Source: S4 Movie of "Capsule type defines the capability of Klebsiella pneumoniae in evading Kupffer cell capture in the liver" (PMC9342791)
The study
The authors infect mice through the bloodstream with Klebsiella pneumoniae strains of different capsule types and follow the bacteria in blood and organs, including by intravital microscopy of the liver. They also test vaccination with formaldehyde-inactivated whole bacteria.

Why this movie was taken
It belongs to the vaccination experiments. Live confocal imaging of liver sinusoids in CD1 mice after intravenous infection with 5 × 10^7 CFU of strain ATCC43816 (capsule type K2, labelled high-virulence, HV). Left: naïve mouse. Right: mouse immunised with the whole cell vaccine (WCV) made from the same strain. Green: FITC-labelled bacteria (Kpn). Red: Kupffer cells (KC, liver macrophages; anti-F4/80). Cyan: liver sinusoidal endothelial cells (LSEC; anti-CD31). Blue: neutrophils (PMN; anti-Ly6G). Each panel has its own clock, from 0 to about 90 s (left) and 85 s (right); the methods give about 2 s between images. The exact time after infection at clock zero is not stated for this movie. Scale label 10 µm.

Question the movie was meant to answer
How do the bacteria behave in the liver sinusoids, and in relation to the labelled host cells, in a naïve compared with a vaccinated mouse?

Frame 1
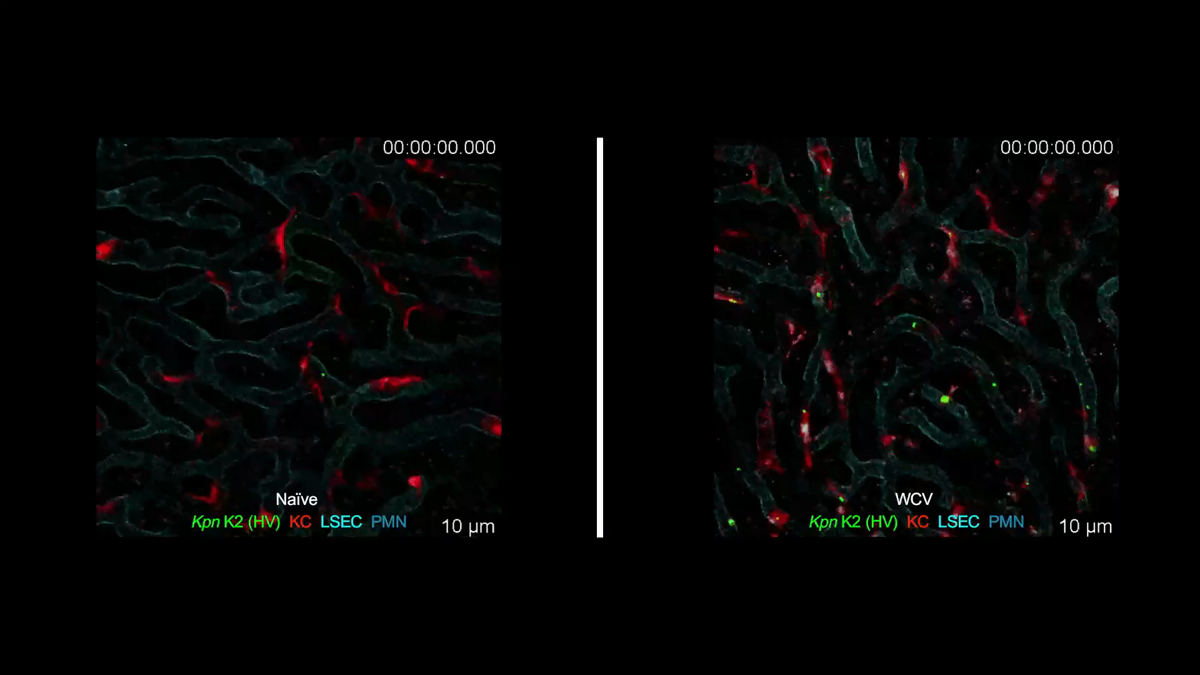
The liver is filtering bacteria from the blood. Portal and arterial blood percolates slowly through sinusoids lined by CD31-labelled endothelium, while F4/80-labelled Kupffer cells sit inside these channels, where their receptors can seize passing particles; the dark areas between are mostly unlabelled hepatocyte plates. From other work, a thick capsule such as K2 hides the surface structures that complement and phagocyte receptors would recognise, so virulent Klebsiella can slip past this filter. Vaccination should supply antibodies that coat the bacteria and offer Fc and complement handles for capture. The movie tests whether that changes which bacteria stop, and on which cells.

Already the two livers differ. In the naïve mouse, Kupffer cells are plentiful but almost bacteria-free, with one faint bacterial speck beside a Kupffer cell, so scarce macrophages cannot explain the low number. In the vaccinated mouse, roughly ten bacterial spots are present: some on or touching Kupffer cells, others along sinusoids with no F4/80 signal nearby, suggesting endothelium may also hold them. One much larger spot is probably a clump, perhaps antibody-agglutinated. Pale patches on several Kupffer cells could be overlapping neutrophil signal, but I can't identify them. A single frame cannot separate attached from drifting bacteria; persistence over the next images will.

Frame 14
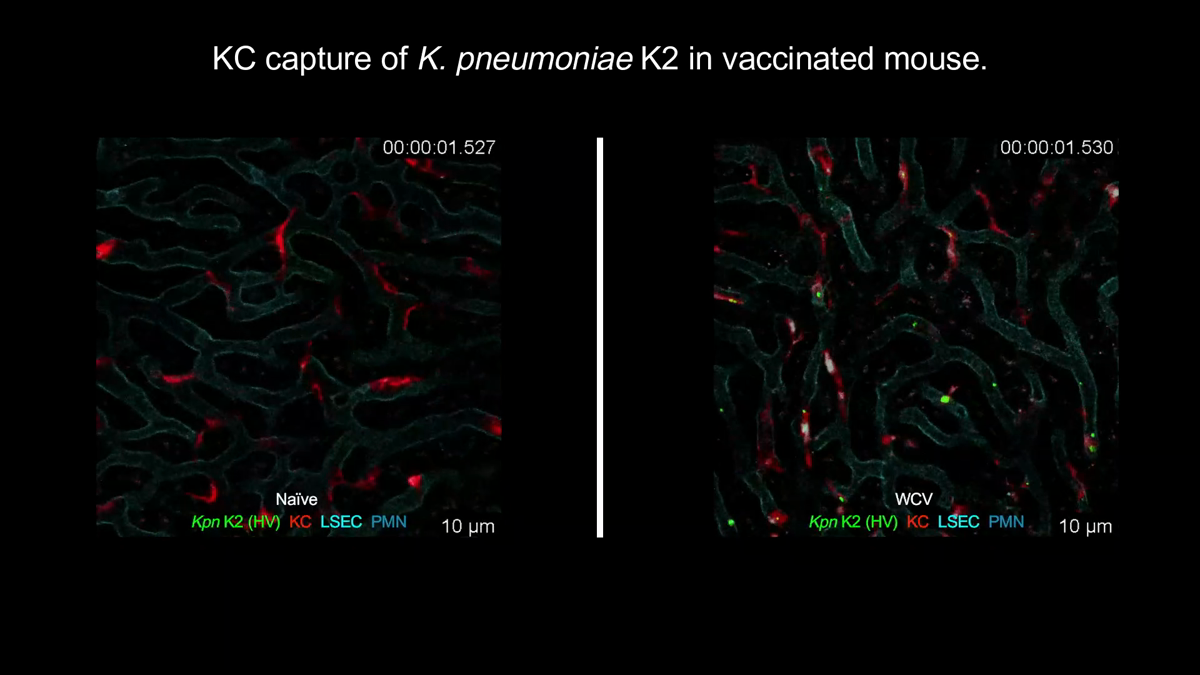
The vaccinated liver is holding most of its visible bacteria against flow: the large clump, the spots along the curved sinusoids and the one at a Kupffer cell keep their places through 1.5 s. That argues for attachment, though so short a hold cannot show engulfment. Several have no F4/80 signal beside them, so endothelial tethering, or a Kupffer cell process out of plane, remains possible.

Two bacteria appear still mobile. One shifts progressively along a sinusoid near the edge of the field; another seems to move toward a Kupffer cell where a bacterium already sits. These steps are small, suggesting slow flow or probably intermittent contact with the wall, if each is the same bacterium.

In the naïve liver, the lone speck is gone from beside its Kupffer cell, as expected for a passing, uncaptured bacterium, although the focal plane also shifts slightly. Antibody-mediated capture could explain the contrast, but this interval doesn't test it.

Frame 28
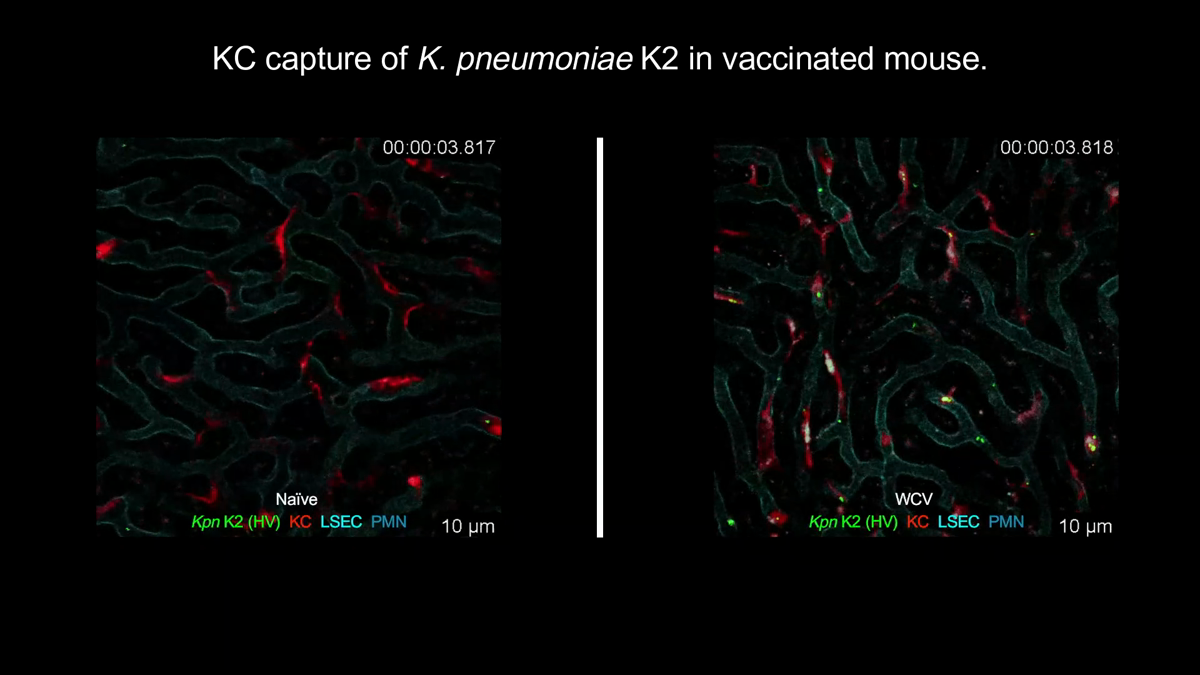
A Kupffer cell in the vaccinated liver catches a bacterium in view. The bacterium that was travelling along the edge sinusoid toward the Kupffer cell already holding one reaches that cell by 2.3 s and stays, so flow delivered it and contact with the macrophage stopped it. A bacterium coated with antibody could be gripped this fast, though the coat itself is not imaged.

The large clump now overlaps F4/80 signal and resolves into about two spots, so a Kupffer cell process probably holds it. The change comes within one image step as the focal plane shifts, so it cannot be read as engulfment or as the clump breaking up. The same shift brings other bacteria into view at 3.1 s: a pair in the looped sinusoid, where a blurred trace already showed at 2.3 s, and single bacteria elsewhere. They hold position without obvious F4/80 overlap, but they may have been there all along, so the rise in number does not measure new capture. The earlier bacteria in the curved sinusoid also remain, favouring firm attachment to endothelium or to unseen macrophage processes.

The naïve liver now shows a few specks, one on a Kupffer cell at the edge. Contact therefore does occur there; whether it lasts is the useful comparison.

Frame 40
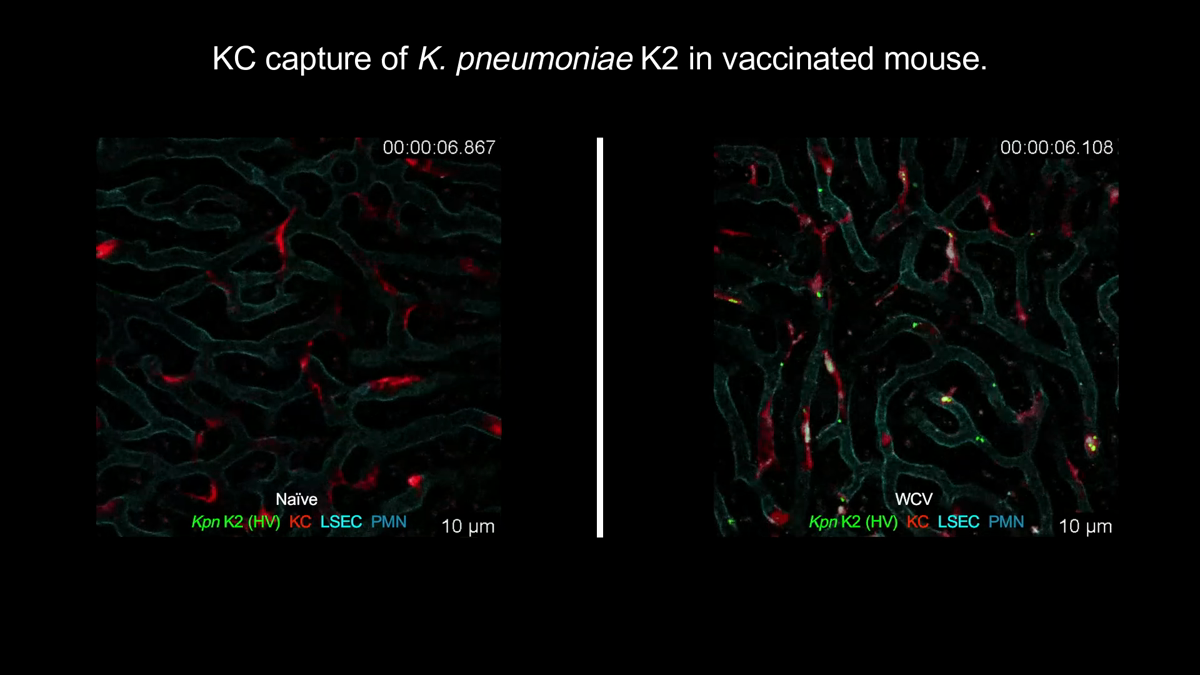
The naïve liver lets bacteria pass, while the vaccinated liver keeps them. In the naïve mouse, the bacterium on the Kupffer cell at the edge of the field is gone by the next image, so that contact did not become lasting capture. A bright bacterium then appears in a sinusoid just below a Kupffer cell, for one image only, about 0.8 s. Loss from the focal plane could mimic departure, but the neighbouring Kupffer cells stay in view. This fits a capsule that gives macrophages little to grip.

In the vaccinated mouse, the former clump on its Kupffer cell, the cluster on the Kupffer cell near the lateral edge and the pair in the looped sinusoid have all held for at least 2.3 s. A further bacterium beside that pair shows up at 4.6 s and is gone at 5.3 s, so capture is not universal. Antibody bridging to Fc or complement receptors probably stabilises the Kupffer cell contacts; what holds the pair, with no F4/80 signal, remains open.

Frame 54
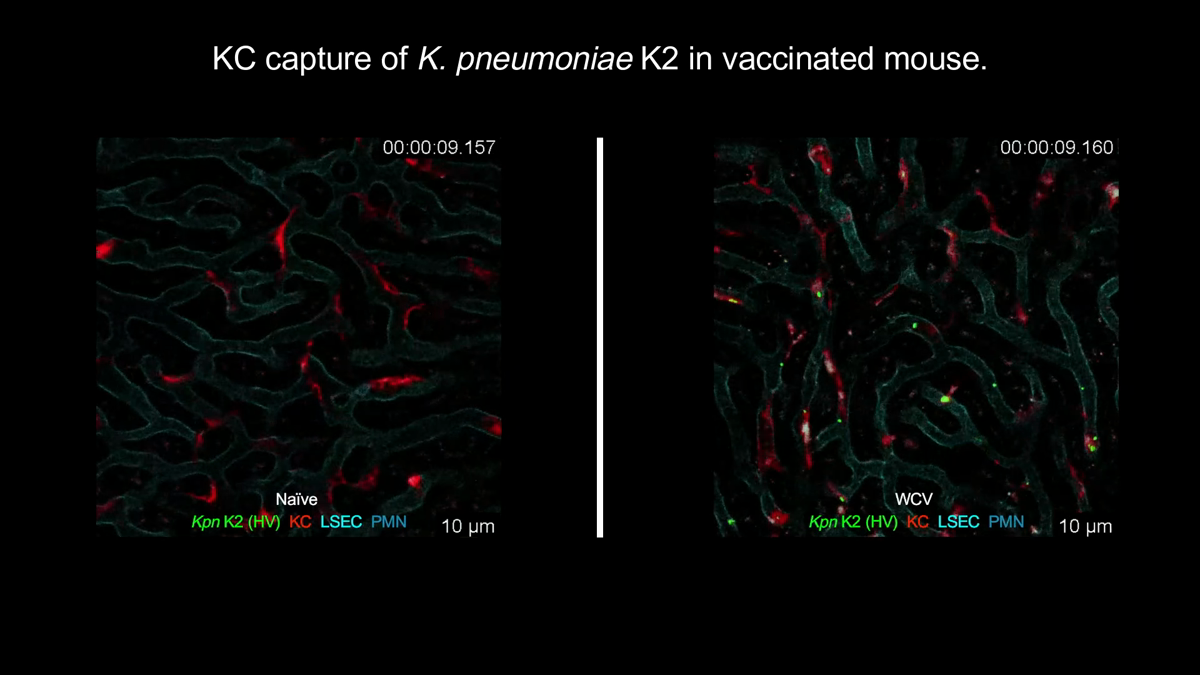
Kupffer cells in the vaccinated liver keep their grip on captured bacteria, and one uncertain attachment now looks like a macrophage contact. The bacterium in the upper curved sinusoid stays put for another 3 s while F4/80 signal strengthens right beside it as the focal plane drifts, so a Kupffer cell partly out of plane is probably what stopped it. That weakens the earlier case for endothelial capture at this site. Its neighbour farther along the vessel also holds, still without visible F4/80 signal.

The clump remains docked at a Kupffer cell process, and the bacterium on the Kupffer cell across the field also stays. The pair in the looped sinusoid fades from 7.6 s into a blurred trace at the same place, just as the walls of that vessel lose sharpness, and a bacterium in an upper sinusoid dims without moving. Both have probably slipped out of the focal plane with the tissue rather than let go.

The naïve liver shows no clear bacterium retained on its well-focused Kupffer cells, consistent with poor recognition of the K2 capsule without vaccine-induced antibody.

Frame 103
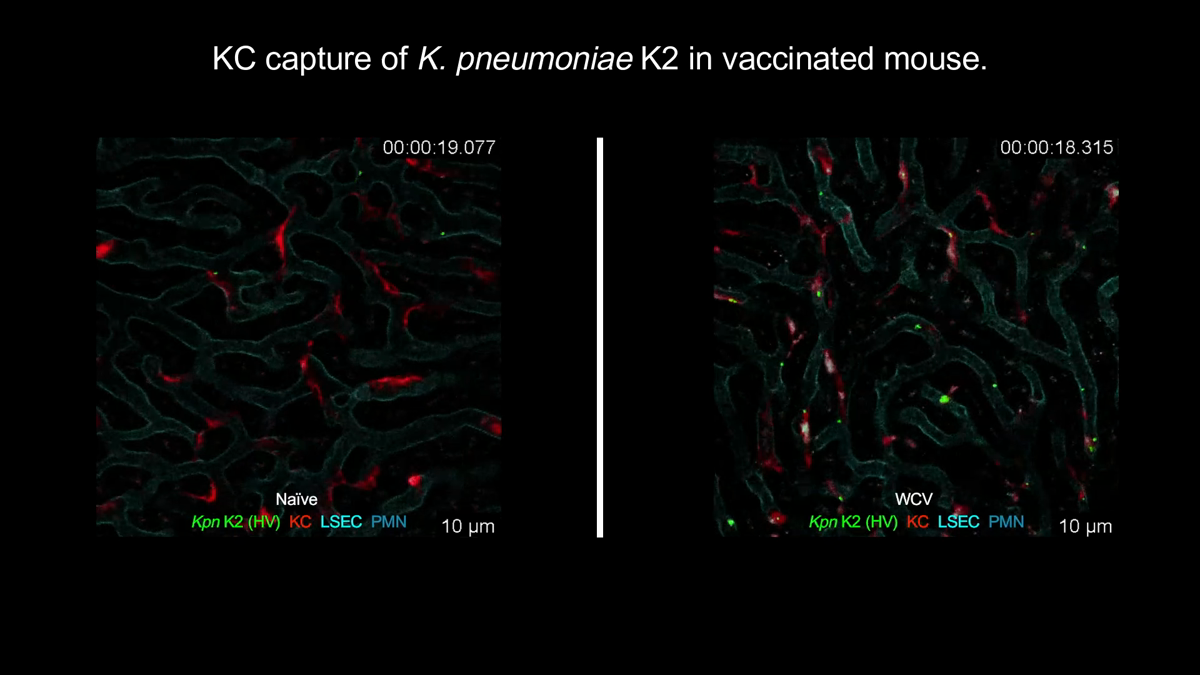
Kupffer cells in the vaccinated liver are retaining bacteria for many seconds, with no clear new capture in this interval. Bacterial signal on the Kupffer cell at the upper vessel branch was already there at the start and only returns to full brightness by 12.2 s with focus, so this cell is keeping an old catch. The clump, the bacteria on the Kupffer cell near the lateral edge and the bacterium on the left-hand Kupffer cell remain docked. Such durable contact fits antibody engaging Fc or complement receptors, though uptake into the cell is not resolved.

The pair in the looped sinusoid sharpens again at the same site from 11.4 to about 15 s, then fades as the focus shifts back, confirming that it had not detached. The clump's apparent splitting likewise recurs with focus. Other bacteria, including the one in the upper sinusoid, remain fixed without visible F4/80 signal, leaving endothelial tethering possible.

The naïve liver still receives bacteria: specks appear in different sinusoids, mostly changing position between images. One now touches a Kupffer cell, but similar signal there at 13.0 s was gone by the next image. Supply therefore is not absent; stable capture is what appears to be lacking.

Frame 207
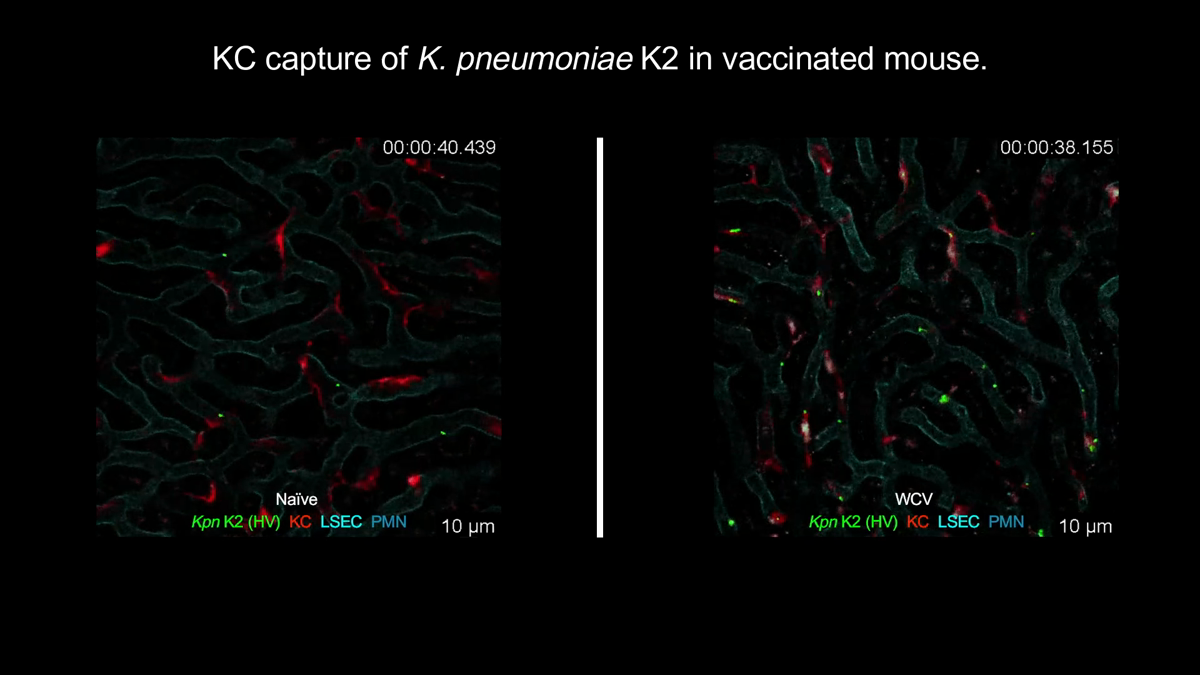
Kupffer cells in the vaccinated liver keep what they hold and add more, while some bacteria held without a visible macrophage let go. At the left edge, a rounded bacterial body, perhaps two bacteria, lands on a Kupffer cell process at 23.7 s. By 26.7 s it lies lengthwise along the process and stays, as if a first touch spread into broader contact through more antibody-receptor bonds. In the upper curved sinusoid a second bacterium joins the first at about 26 s, with F4/80 signal against them at 31–37 s. The clump and the bacterium at the upper-left Kupffer cell have not moved. Near the lower edge, one bacterium holds for 3 s, travels on at 31.3 s, and stops from 32.0 s beside pale, partly F4/80-positive material.

Release also occurs. The bacterium in the upper sinusoid, in place from the start to 19.1 s, is gone at 19.8 s while the vessel wall is sharp. The pair in the looped sinusoid shifts a short step along the vessel at about 29 s and fades after 35 s, perhaps with focus. Another bacterium stops farther along the curved sinusoid with no F4/80 signal, so endothelial tethering remains possible but may be weaker.

In the naïve liver, earlier specks are gone and one adjoins another Kupffer cell. Another hovers near a sinusoid wall from 36.6 s with one image missed, so slowing can occur without vaccination, but nothing accumulates on Kupffer cells.

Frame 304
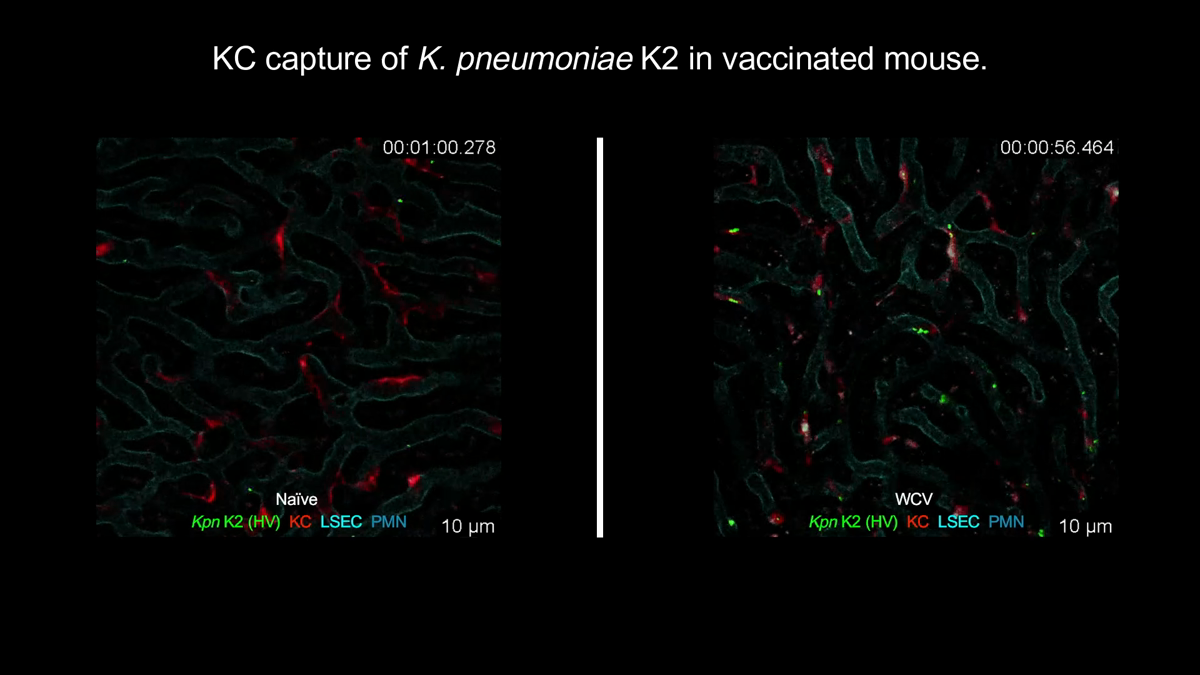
Kupffer cells in the vaccinated liver are now gathering several bacteria at the same capture sites. In the upper curved sinusoid, another bacterium joins at 43.5 s and a short row forms by about 47–52 s. The row persists in every phase of the tissue's focus shifts, with F4/80 signal repeatedly at its end, so a partly hidden macrophage probably holds it. Bound bacteria might also snag later arrivals through antibody cross-linking, but that is a guess. Farther along, bacteria without visible F4/80 signal go from two to three at about 40 s. A new bacterium reaches the tip of the Kupffer cell at the upper branch only at 56.5 s.

A circulating leukocyte squeezes through the looped sinusoid from 40.4 to 43.5 s, rounded at first and then elongated as it slows in the narrow vessel, and leaves. Its labelling is closer to the CD31 hue than to a pure Ly6G one, so whether it is a neutrophil is uncertain, and it takes up no visible bacteria. The pair had already gone from its path at 40.4 s, with the vessel sharp, so the leukocyte did not sweep it away.

In the naïve liver, a bacterium stays on a Kupffer cell process from 57.2 to 59.5 s, the longest such contact so far, but has moved off by 60.3 s. Another creeps along a sinusoid wall from about 41 to 48 s, and one sits at the same place from 51.9 s, sometimes dim. Bacteria there can touch and slow without a lasting Kupffer cell load.

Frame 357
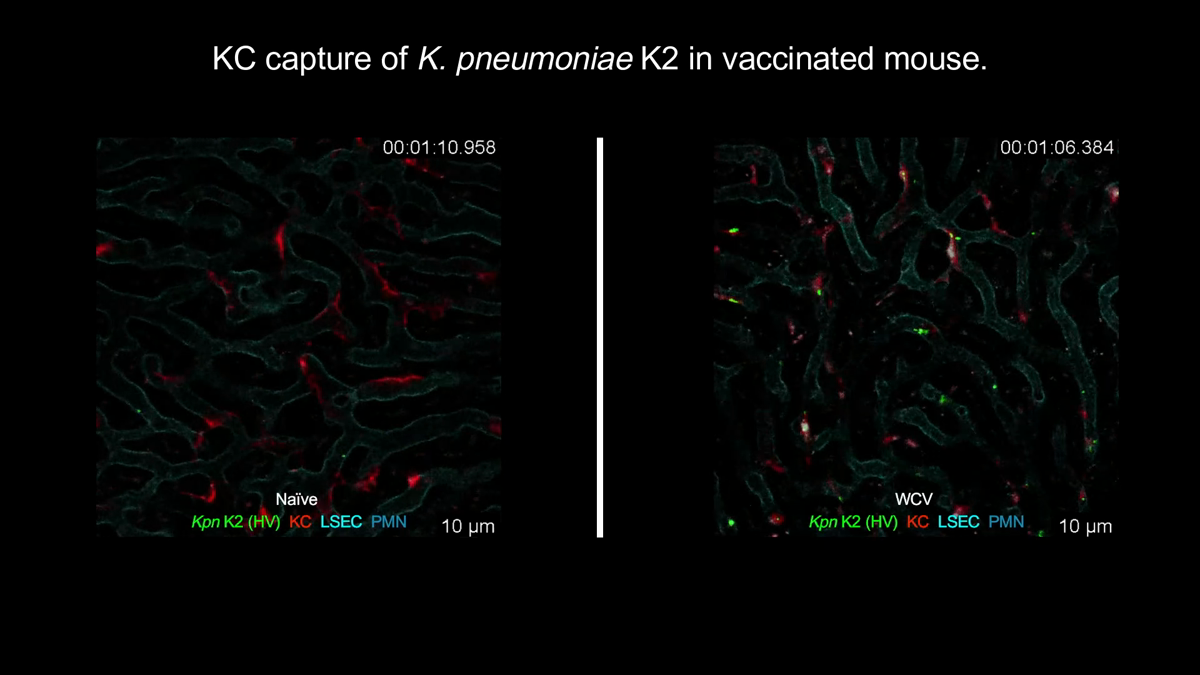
Kupffer cells in the vaccinated liver are now mostly holding what they caught, with little new accumulation in view. The row in the upper curved sinusoid, the clump and the bacterium at the left-hand Kupffer cell have kept their sites for another 10 s. When focus sharpens at about 60–63 s, the clump again lies against F4/80-positive material. The late arrival at the tip of the upper-branch Kupffer cell probably slid along its surface: by 58.0 s a bacterium sits beside the tip, and one stays there to 66.4 s. That would fit a weak first contact becoming firmer as more antibody-receptor bonds form, though replacement by another bacterium is possible.

In the naïve liver, most bacteria still appear only briefly, but one remains against a sinusoid wall at the same place from 60.3 s, slides a short way and is gone by 66.4 s. No F4/80 signal lies beside it, so naïve endothelium or slow flow at the wall can detain a bacterium for several seconds. A rounded Ly6G-positive neutrophil shows beside a Kupffer cell at 64.1 s only; a hazy patch in the neighbouring vessel 0.8 s later may be the same cell leaving the focal plane, so it was probably passing through rather than adhering. The pale patches on the vaccinated Kupffer cells lack its form and stay put, which weakens my earlier neutrophil suggestion without excluding adherent ones.

